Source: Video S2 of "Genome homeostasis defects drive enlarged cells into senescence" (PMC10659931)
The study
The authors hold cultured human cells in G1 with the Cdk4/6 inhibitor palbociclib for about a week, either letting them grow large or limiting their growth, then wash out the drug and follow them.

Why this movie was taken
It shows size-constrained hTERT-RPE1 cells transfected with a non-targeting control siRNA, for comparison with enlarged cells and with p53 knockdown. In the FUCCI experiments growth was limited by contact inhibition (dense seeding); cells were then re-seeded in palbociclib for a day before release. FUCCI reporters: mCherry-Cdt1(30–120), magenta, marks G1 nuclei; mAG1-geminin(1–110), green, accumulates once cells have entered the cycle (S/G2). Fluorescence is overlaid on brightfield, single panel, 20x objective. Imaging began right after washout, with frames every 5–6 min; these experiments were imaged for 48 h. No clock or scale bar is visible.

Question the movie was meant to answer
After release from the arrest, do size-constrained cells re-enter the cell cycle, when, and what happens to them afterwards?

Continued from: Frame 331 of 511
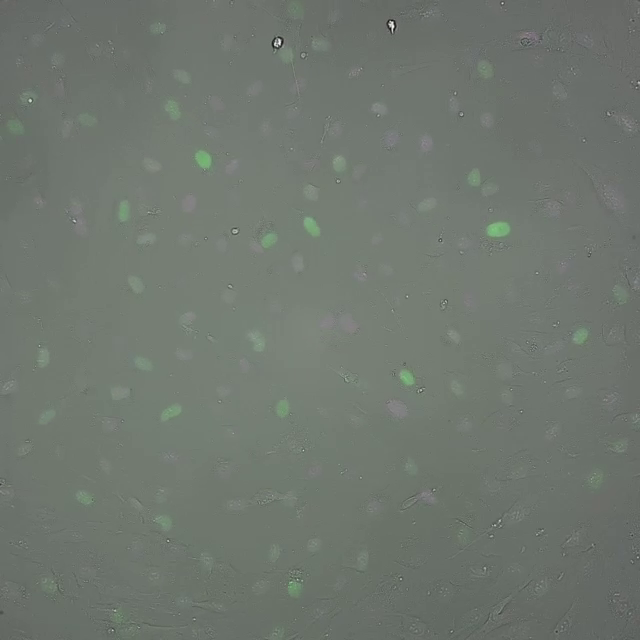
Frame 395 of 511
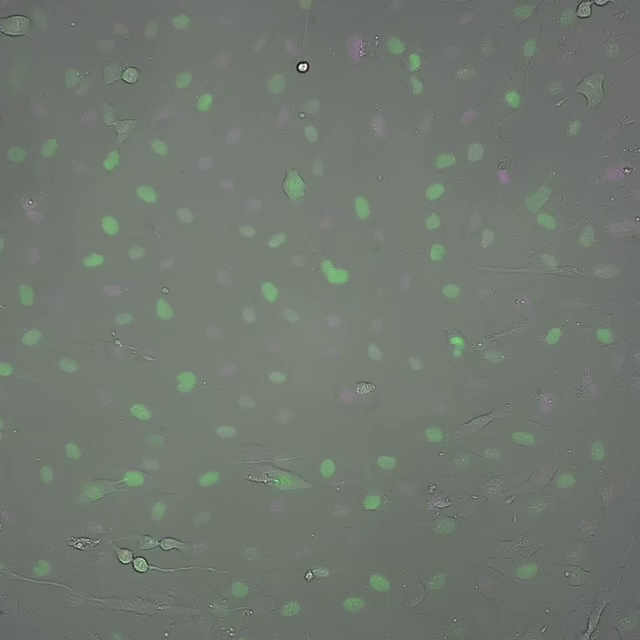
The size-constrained cells' daughters now move through their second S/G2 and begin to divide, about 37 hours after washout. Geminin-positive nuclei roughly triple from two dozen to about 80 and brighten steadily, so APC/C-Cdh1 stays off in most as cyclin A–Cdk2 activity probably builds.

Mitosis returns from about 36 hours. A bright central nucleus releases its geminin and its cell cleaves about half an hour later. In the last half hour or so, four rounded or angular bodies at lower left, and paired bodies at upper left, carry little geminin, suggesting recent divisions, and an angular upper-central cell has diffuse geminin, fitting nuclear envelope breakdown. First divisions began at about 14 hours, so the earliest second cycles probably took about 21 hours, though lineages were not followed.

Of the two bright stragglers, the left one stays geminin-positive, while the right one loses most of its geminin over several hours in a nucleus that stays single and intact. Its counterpart keeps its signal for most of that time, so bleaching is unlikely. It has probably left G2 without mitosis through premature APC/C-Cdh1 activation; RPE1 cells released from long palbociclib arrest are known to revert this way when p53 is present (PMC8922273). Some Cdt1-positive nuclei persist; a granular refractile body now touches one, suggesting death of a neighbour or retraction.

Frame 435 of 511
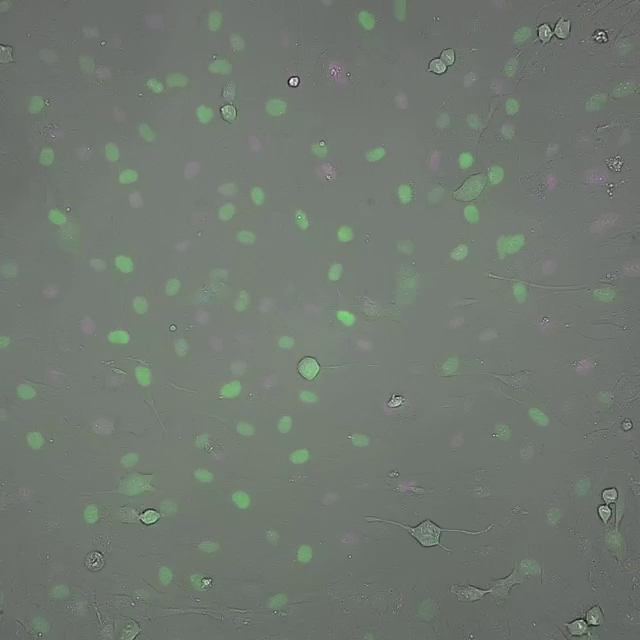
The daughters of the size-constrained cells are now completing their second cycle in numbers, about 41 hours after washout. Divisions come in ones and twos for most of this interval and then cluster in roughly its last hour, when at least ten joined or touching pairs of small, geminin-poor bodies appear, consistent with APC/C-driven exit. Others are entering mitosis: angular or still-flat cells carry geminin throughout the body, fitting nuclear envelope breakdown before rounding. One bright, lobed nucleus stays intact for over three hours while its cell migrates, then gives way to a tethered sphere with diffuse geminin.

The four rounded bodies at lower left flattened within about 40 minutes, supporting their reading as daughters. The first wave was half complete only by about 20 hours, and most nuclei here remain geminin-positive, so a typical second cycle is probably longer than the 21 hours or so of the fastest cells.

The left-hand bright straggler now fades as well: over about three hours its geminin falls by roughly two-thirds in a single, intact nucleus, while neighbours stay bright. It too has probably left G2 without dividing.

Some Cdt1-positive nuclei persist, including the one beside the refractile body. That body contracts while the nucleus stays visible, so it is probably a separate dying cell or debris. A granular body at lower left also rounds and persists for hours, more like dying than mitosis.

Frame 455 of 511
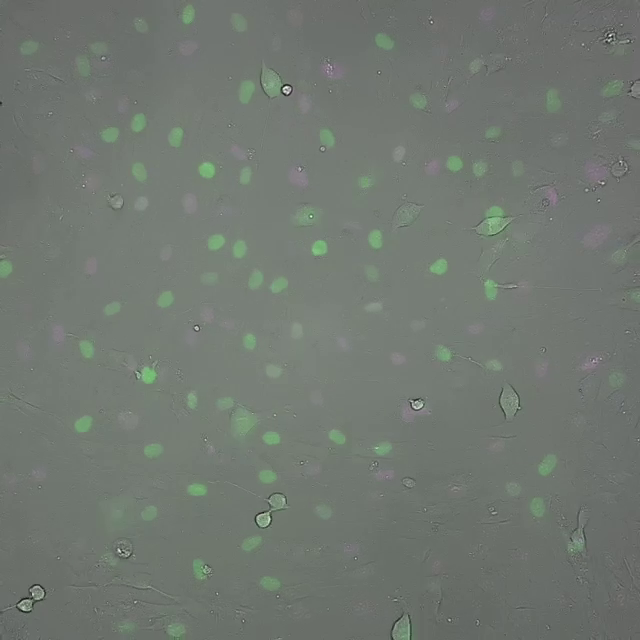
The daughters of the size-constrained cells are in the thick of their second mitotic wave, about 43 hours after washout. Three left-hand cells each go from nuclear geminin release to cleavage in roughly 25–30 minutes, and most of their daughters flatten within another 10–20. The angular lower-left cell also splits, and two new joined pairs appear lower in the field. This pace matches the quick first-cycle divisions, so the spindle checkpoint is probably still being satisfied without delay. The tethered sphere cleaves into two within a frame, and both daughters flatten within about 25 minutes, so its long-intact, lobed nucleus did not prevent division.

More cells follow: the bright central nucleus releases its geminin and its cell splits about half an hour later. A large upper-right cell with a broad, lobed nucleus takes about an hour; it holds a pale internal line for some 20–25 minutes and then cleaves, so the line was probably its aligned chromosomes. Geminin-positive nuclei are only about a fifth fewer, so much of the population remains in S/G2.

A bright left-hand nucleus stays intact while its cell edges turn ragged. Some Cdt1-positive nuclei persist, and the granular lower-left body neither divides nor respreads, further favouring death.

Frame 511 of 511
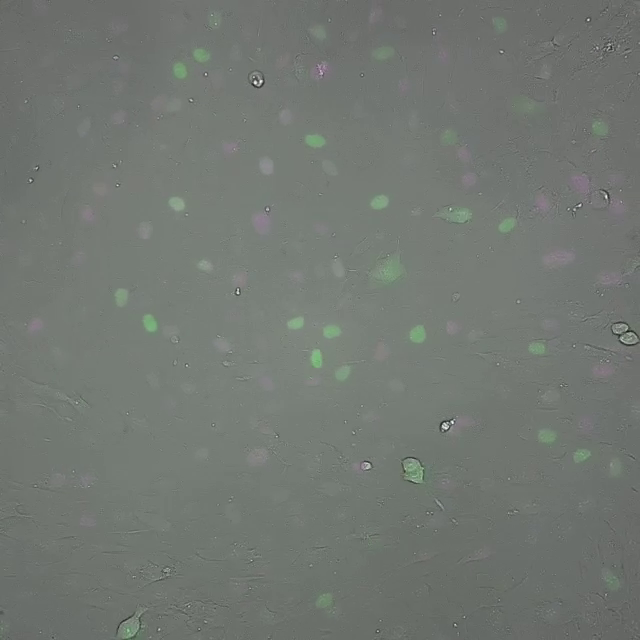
Most of the size-constrained cells' daughters have now finished their second cycle and returned to G1, about 48 hours after washout. Geminin-positive nuclei fall by more than half, from roughly 70 to about 30, while joined pairs of new daughters keep appearing, then flatten as geminin fades. Remaining nuclei stay bright, so APC/C-driven destruction at division explains the loss better than bleaching. Many nuclei are now pale or faintly Cdt1-positive; whether they will start a third cycle cannot be read yet.

The bright left-hand nucleus with ragged cell edges releases its geminin early in this interval and its cell then rounds and appears to cleave, so the raggedness was not death. A geminin-poor pair at the right edge has probably just divided, and a lower-central cell contracts with geminin throughout its body and a pale line inside, probably in metaphase. A thin process beside it retracts into a small refractile body against a Cdt1-positive nucleus; that nucleus keeps its reporter, so the cell's death is not shown.

The other refractile body still adjoins a Cdt1-positive nucleus that persists, so that cell is probably alive and carrying debris.

Thus most size-constrained cells re-entered the cycle from about six hours, divided mainly at 15–23 hours with half the wave done by about 20, and their progeny largely cycled again, with few persistent laggards.

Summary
Palbociclib holds these RPE1 cells in G1 by blocking Cdk4/6, so Rb restrains E2F and APC/C-Cdh1 destroys the geminin reporter. At washout nearly all visible nuclei carry Cdt1 reporter and none clear geminin. A few gain geminin by 3–4 hours and many by about 6 hours. Most are geminin-dominant by 12 hours, fitting Cdh1 inactivation followed by S-phase Cdt1 degradation. The first envelope breakdown appears near 13 hours. Divisions follow mainly at 15–23 hours, with about half the wave done by 20, typically within 25–60 minutes of breakdown. Daughters flatten and lose geminin, as expected when APC/C carries them back to G1; by 25 hours fewer than ten geminin-positive nuclei remain. From about 27 hours geminin rises again, and second-cycle divisions start near 36 hours and become frequent from about 41 hours. By 48 hours geminin-positive nuclei have fallen from a peak of about 95 to about 30, with Cdt1 reporter faint in many others. A few cells lag, leave the cycle without dividing or probably die.

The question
Yes: most size-constrained cells re-enter the cycle, divide, and yield progeny that largely cycle again. The movie answers this clearly for the population. Frame 1 shows the G1 state, frames 67–131 S-phase entry, frames 153–240 the first divisions, frame 267 the return to G1, frame 331 second entry and frames 383–511 second divisions.

It answers individual fates only partly. Migration and faint newborn nuclei prevented lineage tracking, so second-cycle length is a population estimate: about 21 hours between the first divisions of each wave and about 26 between their half-way points. Cell size was not measured and no enlarged cells are shown, so the movie alone cannot credit small size. The p53-knockdown counterpart is not fully excluded.

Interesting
1. One very bright left-hand cell stayed in mitosis for about two hours, then flattened without cleaving; a two-lobed or double nucleus formed and its geminin faded within two hours (frames 175–219). Fading geminin argues for APC/C-driven exit, by slippage or failed cytokinesis, rather than return to G2. I am fairly sure it did not cleave and unsure why; H2B imaging with a cyclin B1 reporter would separate the two.

2. Two bright nuclei stayed geminin-positive for many hours while others divided, then both lost geminin over several hours without breaking down (frames 331–435). This looks like exit from G2 into a G1-like state. In RPE1 cells released from 4–7 days of palbociclib such reversion is p53-dependent and linked to replication stress (PMC8922273). The loss without mitosis is fairly certain, the cause a guess. Tracking 53BP1, PCNA and p21, with and without p53, would test it.

3. Many cells released nuclear geminin while still flat or angular, and some divided tethered (frames 165–177), although at least one began to contract just before its nucleus gave way. Strong adhesions may delay rounding relative to envelope breakdown. I am confident of the order in several cells, but not that the arrest caused it. Actin and paxillin imaging in arrested and never-arrested cells at matched density would test this.

